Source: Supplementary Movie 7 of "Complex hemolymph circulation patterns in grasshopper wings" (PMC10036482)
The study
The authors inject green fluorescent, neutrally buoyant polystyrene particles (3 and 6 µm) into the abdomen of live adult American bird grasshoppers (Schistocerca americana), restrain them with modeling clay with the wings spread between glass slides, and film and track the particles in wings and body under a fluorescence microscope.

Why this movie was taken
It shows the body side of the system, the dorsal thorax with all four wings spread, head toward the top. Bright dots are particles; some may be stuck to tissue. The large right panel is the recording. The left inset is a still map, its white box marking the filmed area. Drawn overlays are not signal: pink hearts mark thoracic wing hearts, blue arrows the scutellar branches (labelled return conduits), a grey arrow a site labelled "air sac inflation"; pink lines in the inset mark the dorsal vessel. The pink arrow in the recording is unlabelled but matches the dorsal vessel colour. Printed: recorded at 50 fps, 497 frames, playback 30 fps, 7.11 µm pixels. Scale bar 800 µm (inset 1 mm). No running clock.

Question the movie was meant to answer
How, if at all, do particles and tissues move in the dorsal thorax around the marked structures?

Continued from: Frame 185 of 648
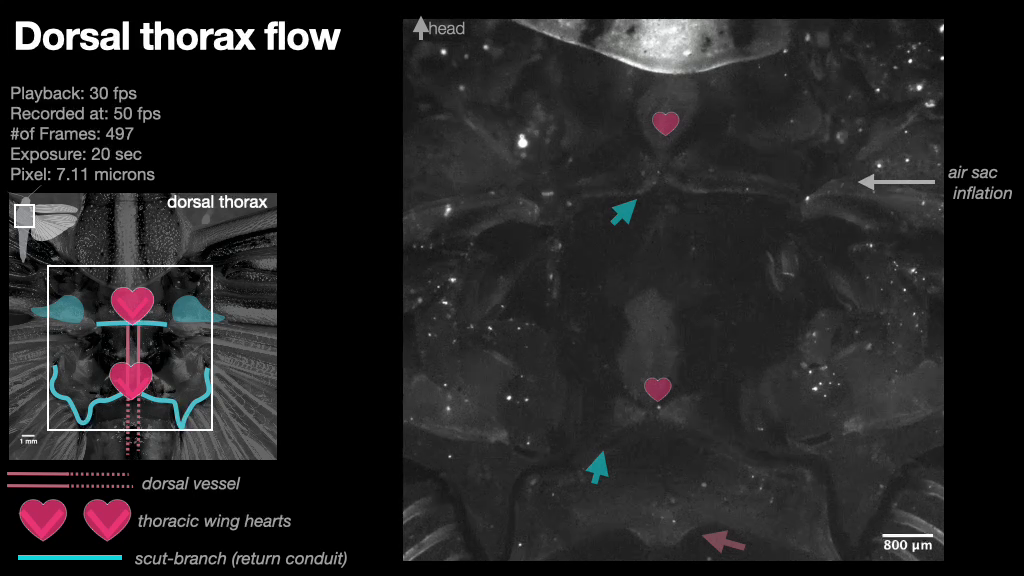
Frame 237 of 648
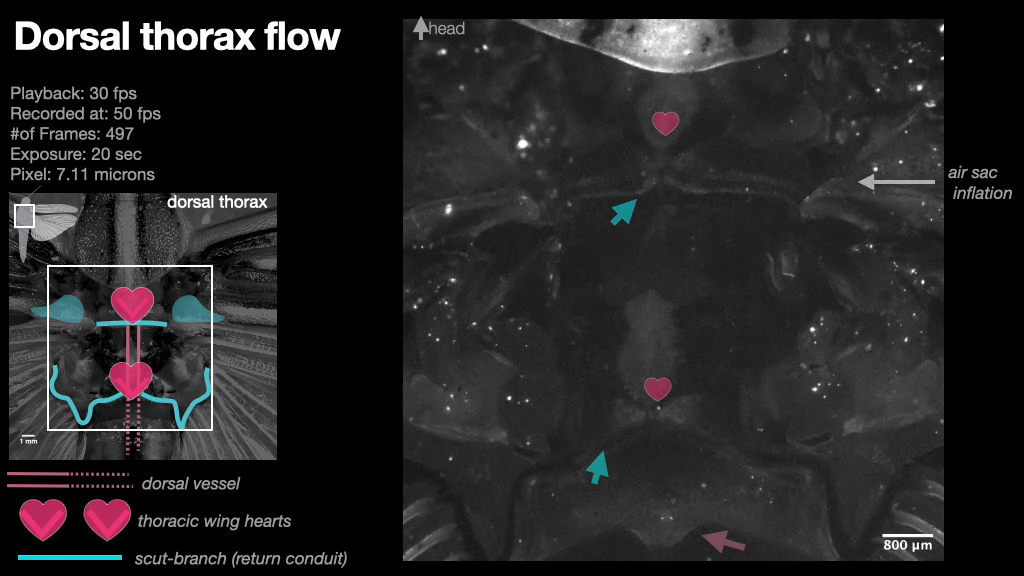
The wing return conduits rest, then pulse again, so hemolymph is delivered to the thorax in beats. For most of this 1.04 s the particles on the marked forewing base hold still, while the one in the posterior scutellar branch slips back by about half its last advance and waits. Near the end both surge by roughly 0.15 mm, toward the hinge and toward the head, about a second after the previous pulse.

The air sac beneath the forewing-base lobe probably spends nearly all this time at low volume. Both lobes begin to refill only at the end, together with the pulse, so here the two rhythms happen to meet.

While the lobes are low, hemolymph beneath the opposite hindwing base carries a particle almost 1 mm rearward and toward the midline in about 0.7 s, and particles beneath the opposite forewing base pass rearward too. The bright particle at the forward branch's lateral end stays put, then streaks and fades as the pulse arrives, consistent with being stuck loosely or waiting in still fluid until the beat. Neither heart's tissue visibly beats.

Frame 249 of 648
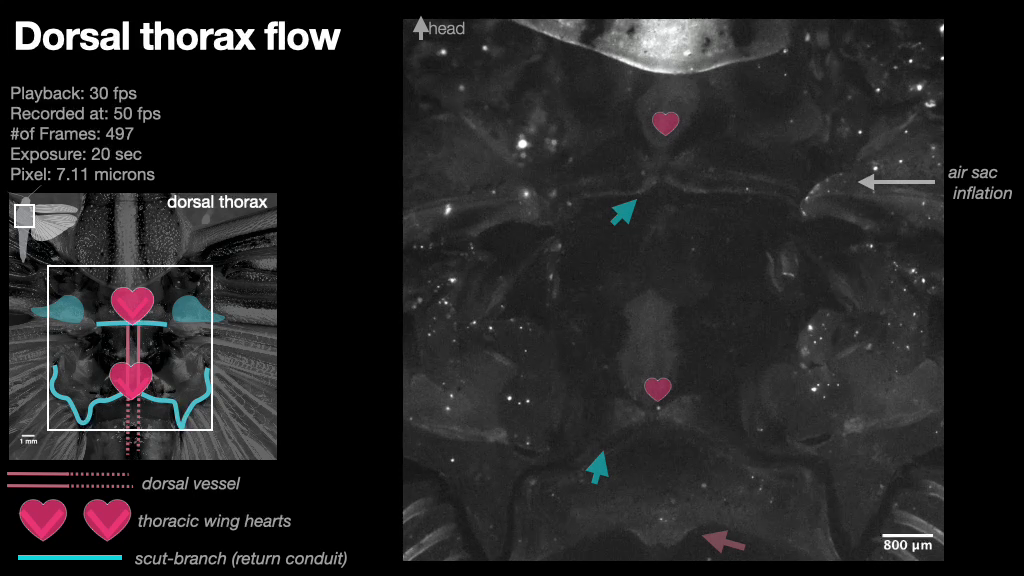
The air sac beneath the forewing-base lobe probably continues its third refill. Over about 0.24 s both forewing-base lobes rise smoothly, the marked one by some 65 µm, and neither has levelled off. Their particles reappear with the surface, as in both earlier refills. The hindwing base on the marked side bulges toward the midline again, consistent with pressure reaching both hinges, and the forward scutellar branch is carried slightly headward.

Hemolymph in the return conduits is between beats. The particle in the posterior branch slips back a little after its surge, and the one on the marked-side half of the forward branch keeps its place. Since that particle shifted toward the midline in an earlier pulse, it is probably waiting in slow fluid or catching on the wall, not permanently stuck.

At the opposite forewing base, several blurred particles rearrange around a bright one that stays fixed. Tissue moving as one sheet would carry them together, so some are probably drifting in hemolymph. At the hindwing base on that side a loose particle starts headward, opposite to the flow seen while the lobes were low, so sac filling may push fluid the other way.

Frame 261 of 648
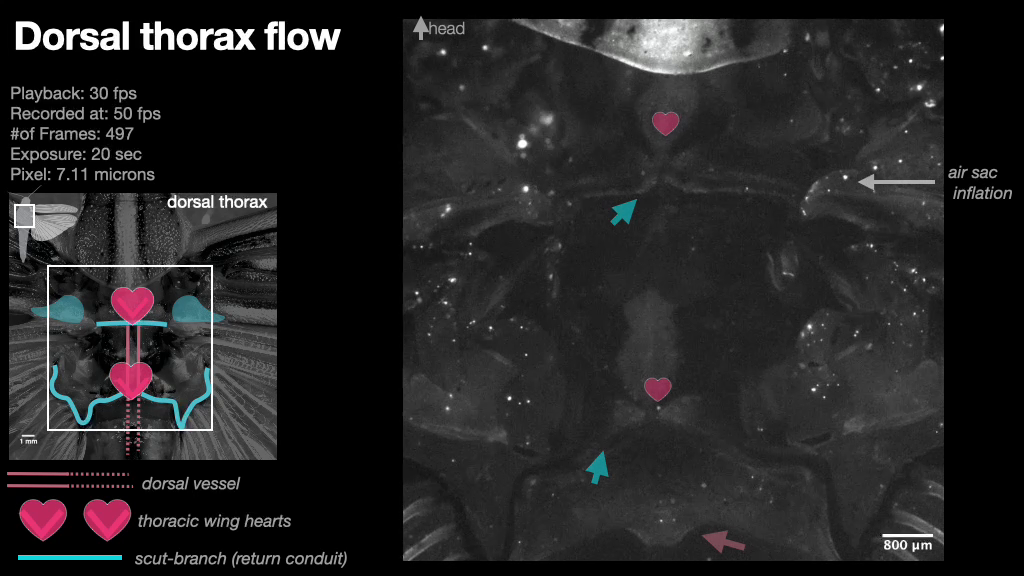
The air sac beneath the forewing-base lobe probably goes on filling, as both forewing-base lobes rise by another 40 µm or so over about 0.24 s. The rise is slowing, so the third refill is probably nearing its end.

Hemolymph beneath the opposite hindwing base runs headward while the lobes fill: a loose particle there travels about 0.3 mm forward past fixed ones. In earlier intervals particles at this site ran rearward as the lobes emptied or stayed low, so the sacs probably displace hemolymph to and fro around the hinges. This tidal movement differs from the one-way steps in the return conduits, whose particles hold still now.

At the opposite forewing base, blurred particles keep rearranging, and a brighter spot appears forward and toward the midline at the end, while the bright particle beside them stays fixed. Hemolymph moving beneath the hinge is likely, though particles changing depth remain possible and no net direction emerges here yet.

The particle on the marked-side half of the forward scutellar branch keeps its place, and the tissue ahead of the rear wing heart shows no beat.

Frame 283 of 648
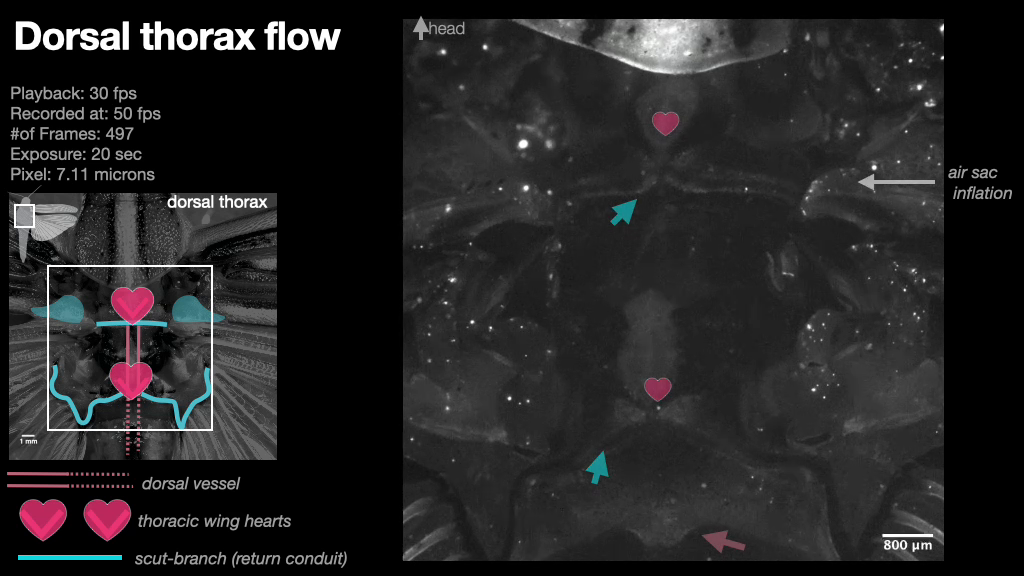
Hemolymph is probably flowing rearward beneath the forewing base opposite the marked lobe. A bright particle there moves rearward and toward the midline by about half a millimetre in about 0.25 s, passing the fixed one on its midline side. A second spot then appears nearer the fixed particle and takes a similar course. Two spots following one route favour a directed stream, perhaps draining toward the lateral end of the forward scutellar branch, and other loose particles took a similar rearward route while the lobes were low. Particles may be swapped between moments, so each path is not certain. None can be followed from here into the branch.

The marked lobe rises another 30 µm and then levels off for the last part of this 0.44 s, so its air sac has probably completed the third refill and entered a hold. The lobe on the opposite side levels off with it.

The rearward stream needs neither rapid lobe movement nor a conduit pulse, since the particles in the forward branch and the posterior branch hold nearly still. Neither heart visibly beats, so the pump driving this stream remains unidentified.

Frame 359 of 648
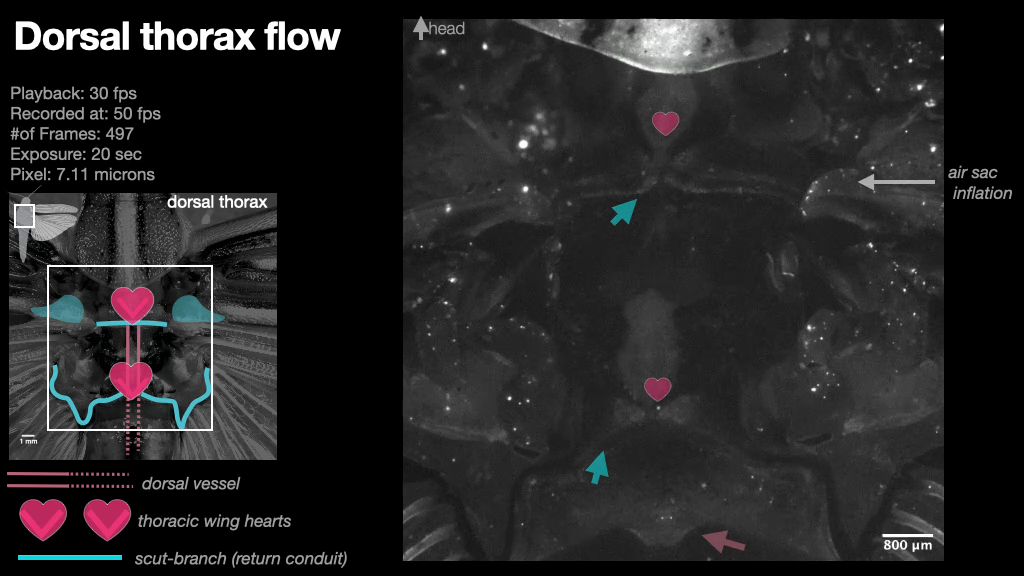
The return conduits keep pulsing while the air sac is held, so the beat does not depend on breathing movement of these lobes. Both forewing-base lobes stay raised and nearly constant for about 1.5 s. In that time the particle in the posterior scutellar branch makes two headward surges of about 0.2 mm, slipping back between them, for a net gain of roughly 0.3 mm. Particles on the marked forewing base step toward the hinge at the same two moments, about 1.2 s apart, and one on the forward branch shifts toward the midline by about 0.1 mm.

A wing heart or the dorsal vessel is the likeliest driver. Midline particles near the dorsal vessel arrow swing at a similar rate, and dorsal heart compressions in this species run at about 0.9 per second (PMC2672055). The tissue over neither wing heart visibly contracts, so the pump is inferred from the flow. This long hold also makes the lobe cycle irregular; a breathing pause is one possible cause.

Beneath the opposite forewing base, loose particles pass rearward several more times, supporting a directed stream. At the hindwing base on that side, particles creep along a rounded rim, as if it swells slowly.

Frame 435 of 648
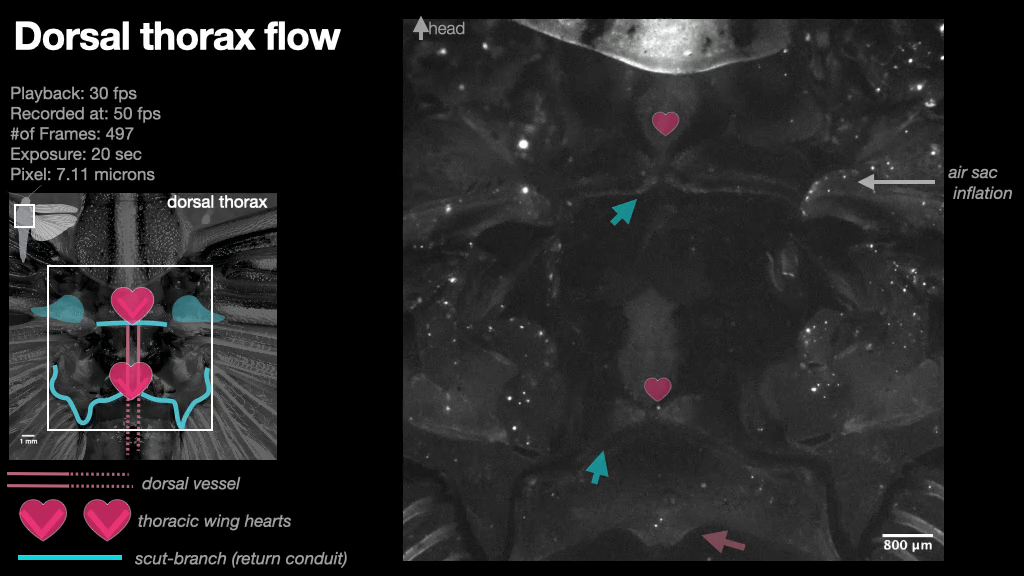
The return conduits pulse once more during the continued hold, so the beat persists with the lobes still. A little over 1.3 s after the previous pulse, the particle in the posterior scutellar branch surges about 0.2 mm headward and then slips back partway, and a particle on the marked forewing base runs about 0.35 mm toward the hinge. The marked lobe meanwhile stays raised, easing down by less than 20 µm over 1.5 s, so its air sac probably stays inflated.

Hemolymph beneath the opposite forewing base carries loose particles rearward in several more passages, and fewer remain: the cluster beside the fixed bright particle goes from several distinct spots to a faint haze, mostly in the first half. The fixed particle and the one on the lobe below it stay bright, so bleaching or general loss of focus is unlikely. Where the loose ones go is not visible, and none is seen entering the forward scutellar branch.

At the opposite hindwing base the rim particles keep creeping along the rounded lobe, so slow swelling probably continues there. Midline particles by the dorsal vessel arrow go on swinging. Neither heart's tissue visibly beats.

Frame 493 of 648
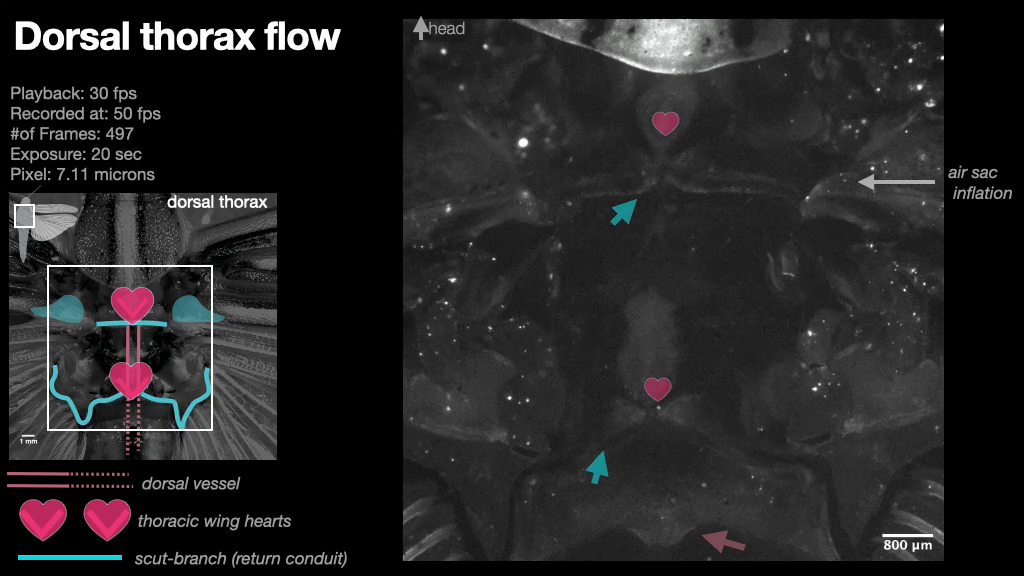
The air sac beneath the forewing-base lobe probably begins to empty abruptly, ending the long hold. The lobe stays raised for about 0.9 s, then drops by some 70 µm in roughly 0.25 s and loses many of its surface particles. The opposite forewing lobe collapses with it, and the bright particle on that dome dims, as expected for a particle riding on the sinking surface. Soft tissue at both hindwing bases snaps back too, so the release reaches all four hinges.

A conduit pulse coincides with the collapse, about 1.3 s after the last. The particle in the posterior scutellar branch surges more than 0.2 mm headward, and particles on the marked forewing base step toward the hinge. Earlier pulses came while the lobe was still, so the collapse may add to the beat but is not needed for it.

Beneath the opposite forewing base, hemolymph carries further particles rearward: one bright spot moves nearly half a millimetre past the fixed particle in about 0.35 s, then is lost. Repeated passages along this route favour a directed stream, although its exit is hidden. Neither wing heart's tissue visibly beats.

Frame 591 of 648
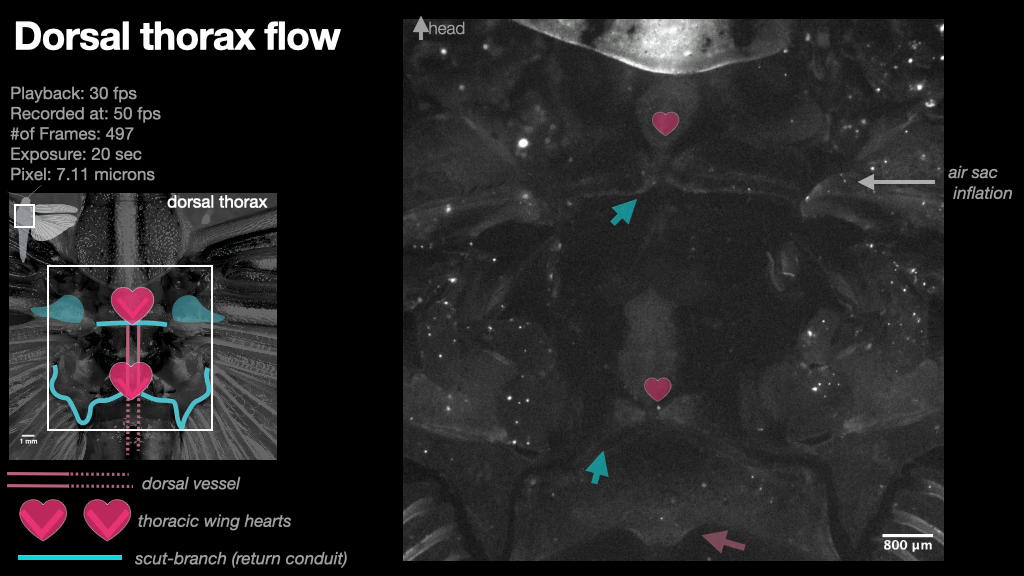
The thorax shows only the last moment of the collapse before the recording stops. For less than a tenth of a second the forewing-base lobe rests about midway between its low position and its held height, so its air sac had probably emptied only partly. The forward scutellar branch keeps its outline, and the edge behind the rear wing heart does not change shape.

After that, no tissue or particle moves. This does not show a pause in hemolymph flow or breathing: the recording has only 497 frames, so the last image is being held.

The system therefore ends with three kinds of movement. The forewing-base lobes swell and sink together on both sides, irregularly and probably with breathing. Hemolymph shifts to and fro beneath the wing bases, with a repeated rearward stream beneath one forewing base. Particles in the return conduits step toward the midline about every 1.2 s, which supports pulsed return flow. Visible contraction of either wing heart remains unresolved.

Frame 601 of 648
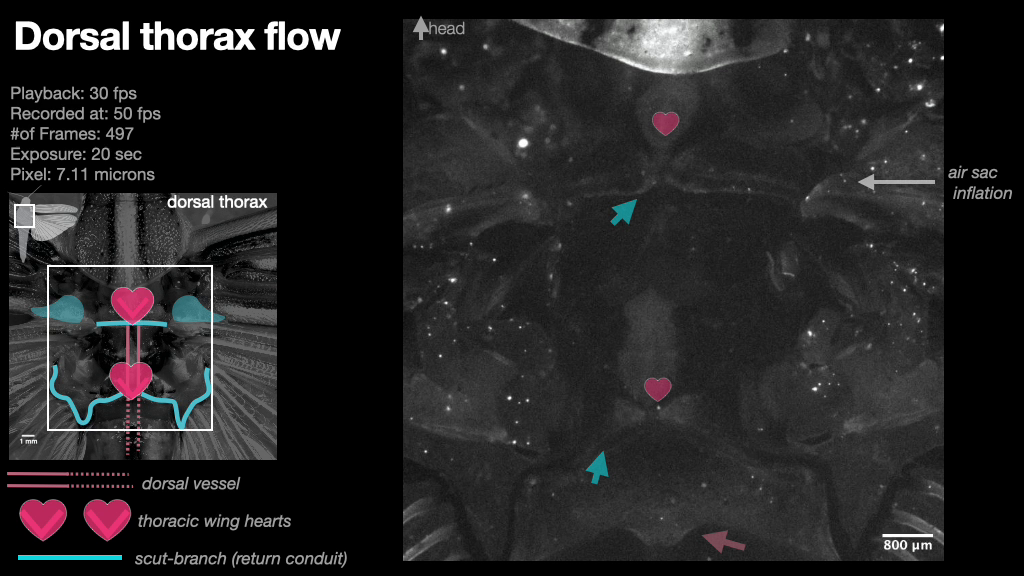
The thorax shows no new movement here. The forewing-base lobe stays partly lowered, the forward scutellar branch keeps its outline, and every particle, including the loose ones beneath the opposite forewing base, holds its exact place. Living tissue and suspended tracers would be unlikely to freeze together this completely. This supports the earlier reading that the last recorded image is being held, so the stillness says nothing about whether breathing, wing-heart beating or hemolymph flow has stopped.

The animal was therefore last seen with the air sac beneath the lobe probably only partly emptied, just after a pulse in the return conduits. Whether the collapse went further, and when the next pulse came, cannot be judged from this point.

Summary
Hemolymph fills the grasshopper's open body cavity and shares it with tracheal air sacs, so breathing can displace it alongside the pumps. One movie frame is one recorded frame (0.02 s), and the image freezes after frame 497, so the recording covers about 10 s.

The speckled lobe at the marked forewing base sank until about 0.8 s, refilled from 1.0 to 1.8 s, and emptied by about 2.8 s. It half refilled by 3.4 s, fell again without a hold, stayed low until 4.6 s, refilled by 5.5 s, stayed raised to 9.6 s, then dropped partway. The lobe at the opposite forewing base moved with it, and soft tissue at the hindwing bases bulged and drew back at several of the same turns.

Return conduits kept a different rhythm. Particles on the marked forewing base stepped toward the hinge at about 1.1, 2.3, 3.6, 4.6, 5.9, 7.1, 8.4 and 9.7 s, averaging 1.22 s apart. From 3.6 s, a particle in the posterior scutellar branch behind the opposite hindwing base surged headward at the same moments.

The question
The movie answers much of it. Tissue moves: the forewing-base lobes rise and sink together, and their particles ride on the surface. Air sac pressure is the likely cause, though the sacs themselves are not seen. The forward scutellar branch shifts by only 20–30 µm with the lobes.

Particles also travel through the return conduits. The posterior-branch particle gained close to 1 mm headward, slipping back after each surge. At 3.6 s another moved nearly 0.3 mm toward the front wing heart at the forward branch's midline end, and one on that branch's marked-side half crept about 0.2 mm toward the midline. This supports pulsed return flow toward the midline. The pump is inferred: neither wing heart visibly contracts, although particles by the dorsal vessel arrow swing at about 0.84 per second.

Elsewhere flow was less one-way. Beneath the opposite hindwing base, particles ran rearward while the lobes emptied or stayed low, and headward during the third refill. Beneath the opposite forewing base, some moved headward early, but many later passages were rearward. Their exit is hidden. The still frames after 497 carry no information.

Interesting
First, the conduit pulse does not need the lobes to move. It continued at about 5.9, 7.1 and 8.4 s while they were held raised, and other pulses fell during filling or emptying. I am confident that the two rhythms are separate. The pulse rate, about 49 per minute, is near the 55 per minute measured for dorsal heart compression in this species (PMC2672055). The same study found tracheal compressions at 0.8–1.0 per second, so rate alone cannot identify the pump. Thoracic wing hearts are known to aspirate hemolymph from adult wings (PMC10113369). Recording heart and abdominal movement together, then silencing one wing heart, would test which pump acts.

Second, the lobe rhythm is irregular and two-sided: filling began at about 1.0, 3.0 and 4.6 s, then a hold lasted about 4 s. A breathing pause or a response to restraint could explain it. My confidence is high for the irregularity and low for the cause. Simultaneous CO₂ release would test it.

Third, the sacs may act as a second, tidal pump around the hinges, since flow beneath the opposite hindwing base changed direction with lobe state. My confidence is moderate, because only a few particles show it. Controlled tracheal pressure with more tracers would test whether flow reverses on command.

